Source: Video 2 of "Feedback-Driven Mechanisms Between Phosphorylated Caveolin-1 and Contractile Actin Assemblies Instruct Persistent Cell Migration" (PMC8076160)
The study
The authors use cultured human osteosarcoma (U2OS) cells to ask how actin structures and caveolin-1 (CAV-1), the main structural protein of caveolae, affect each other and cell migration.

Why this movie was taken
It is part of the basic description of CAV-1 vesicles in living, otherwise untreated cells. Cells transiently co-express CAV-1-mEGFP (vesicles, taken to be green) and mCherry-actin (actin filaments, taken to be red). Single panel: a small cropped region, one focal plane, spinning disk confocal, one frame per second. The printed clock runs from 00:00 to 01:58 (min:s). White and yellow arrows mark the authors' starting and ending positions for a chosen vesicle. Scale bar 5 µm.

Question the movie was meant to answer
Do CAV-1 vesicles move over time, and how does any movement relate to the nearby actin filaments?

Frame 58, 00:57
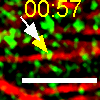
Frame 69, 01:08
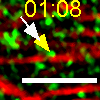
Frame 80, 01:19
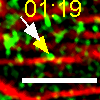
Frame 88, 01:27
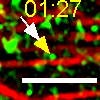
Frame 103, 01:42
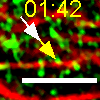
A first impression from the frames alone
CAV-1 structures uncouple from the drifting actin at different times, and the marked carrier then catches up. Seen: the marked carrier stops following its bundle, is about 0.4 µm from the bundle's middle by 87 s, then creeps back into actin overlap by 102 s. The large CAV-1 mass follows the bundles until about 87 s, then rounds up and falls back. A channel offset or whole-field drift should not move two CAV-1 structures oppositely relative to the same actin. Inference: this resembles a slipping clutch or slack membrane tether, with each CAV-1 platform engaging and releasing separately. Known: filamin A and EHD2 can link caveolae to cortical actin. Confined diffusion beside moving actin is the main alternative.

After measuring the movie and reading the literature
A caveolin spot slips behind moving actin
In one cell, one marked caveolin-1 spot drifted about 0.4 µm behind the actin bundle it had been riding on and regained about half of that gap; falling behind looks common among nearby spots, but a slipping grip cannot be told from loose attachment.

First, what could not be shown. No independent cell was available, no perturbation of the offset exists in these movies, and the test for clutch-like snap-back is weak and showed no excess. The cause is therefore untested; what follows is one carrier and one mass in one cell.

In a U2OS cell, actin arcs sweep inward and CAV-1 structures are said to be carried with them. The movie proved to be a crop of the whole-cell Video_1, so I measured both objects without the arrows.

The carrier's lag is real. From 10 to 40 s it stays within about 40 nm of the bundle midline. The next 20 s are confused by merging spots. From about 60 s it lies on the trailing side, about 0.40 µm behind at 90 s. The gap narrows to about 0.2 µm near 109 s and widens again before the spot fades. 'Catches up' is only half true.

The mass gains slightly on its neighbouring bundle until about 92 s and then loses about 0.27 µm. Meanwhile it loses about a third of its area and brightness, and its leading edge retreats three times as far as its trailing edge. That fits loss of a lobe better than release of a whole platform.

The entire image jumps 0.12 µm at 85-88 s and largely springs back at 89 s, in both channels. This exaggerates the surge near 87 s but cannot make the carrier's lag, which began earlier and is far larger than the channel mismatch.

Lagging is not special to this carrier. Of 12 spots that began on a bright bundle's midline, 7 later fell at least 0.26 µm behind, 2 regained half, and 1 returned fully. Median spot speed was about two-thirds of local actin speed, though automatic tracks in this crowded field are noisy. The carrier's dip and return does not exceed its own shuffled steps (p=0.11) and only marginally exceeds stationary jitter (p=0.048, uncorrected); the shuffle test recovered only a third of large injected events. Loose coupling with slippage is the plainest account (inference, about 0.6). A dim CAV-1 strand on the trailing side leaves a restraining link possible.

The paper shows this vesicle in Figure 1C Box 2 as flowing with the arc; its panels skip the largest lag. Figures 2, S1 and S2 give rates and localisation but no distance from actin. The nearest opened paper, PMC8800513, describes CAV-1 vesicles that run along actin and then dwell. What remains new is a measured lag and half recovery across a moving arc: a modest new case of known imperfect coupling.

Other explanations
1. Clutch-like release and re-engagement, about 0.12. For: 40 s of co-movement, then a lag, then a shrinking gap; the mass (1 of 1) changed oppositely, so the two were not controlled in common. Against: recovery only half and followed by renewed lag; half recovery in 2 of 12 tracks, full in 1 of 12; no excess of return excursions in a weak test; no molecular readout.

2. Attachment to another CAV-1 strand or neighbouring structure, about 0.13. For: the carrier lies at the end of a dim green strand running up-left in many frames from 62 s, after a cluster rearrangement at 40-61 s. Against: the strand is not continuously resolved and tension is not measurable.

3. Identity change or one-plane overlap, about 0.13. For: spots merge and split at 40-60 s with tracked steps up to 6 px; neighbouring frames correlate only about 0.73. Against: from 62 to 116 s the spot is followed well without the arrow.

4. Channel misregistration or stage drift as cause of the lag, about 0.02. A real jump occurs at 85-89 s, but the lag began earlier and is about 6 px against a mismatch of at most about 0.5 px.

For the mass only: loss or retraction of a lobe, in plane or out of focus, about 0.65. Against: its upper edge also lagged 1.7 px.

Bundle splitting with the carrier on a second faint strand: no separate red peak there; disfavoured.

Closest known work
Nearest opened paper: PMC8800513. Same: U2OS, CAV-1-mEGFP with mCherry-actin, 1 frame/s, 324 bundle-associated vesicles classed as 'dwelling', 'go and dwelling' or 12% 'other', so vesicle-by-vesicle switching is known. Differs: runs along filaments then stopping; no offset from a moving bundle in the passages read.

PMC8076160 (opened by passages, source): same vesicle; flow with arcs and sliding; not lag and partial recovery.

PMC7054752 (review, opened by passages): filamin A links surface caveolae to actin and limits lateral movement. Differs: surface caveolae, no slip and catch-up.

PMC7650580 (opened by passages): vimentin hinders CAV-1 vesicle motion; no actin-slip measurement in the passages read.

PMC12849310 (abstract only): membrane components stay still while cortical actomyosin flows in Dictyostelium.

PMC6925243, PMC11509677 (abstracts only): caveolae and cytoskeletal mechanics; no such motion described in the text shown.

Left as new: a measured lag of about 0.4 µm and half recovery perpendicular to an arc, for 1 carrier, with lag in 7 of 12 midline-starting tracks of the same cell.

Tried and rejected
The crop is obstructed by arrows, so its parent recording was used. Whole-field drift: a 1.9 px frame jump was found; rejected as cause of the lag, accepted as contributor to absolute motion at 85-89 s. Channel offset: measured in two regions, too small. Second faint actin strand under the carrier: not found. Population snap-back against shuffled steps: dips of at least 2 px were rarer than in the null (18% vs 41%); successive displacements correlate positively at 10-15 s, which makes that null poor, and injected events were detected only 4-32% of the time, so it is context only. Added local-ridge count: 7 of 12 lag, 2 of 12 half recover, 1 of 12 full; for tracks of at least 40 s, 5 of 6 lag and 1 of 6 half recovers; for 60 s, 1 of 2 lags and none recovers. A control of that classifier on the carrier starting at 55 s was not scored, because the carrier is then no longer steadily within 2 px of the midline. One early script failed and was replaced by a check.

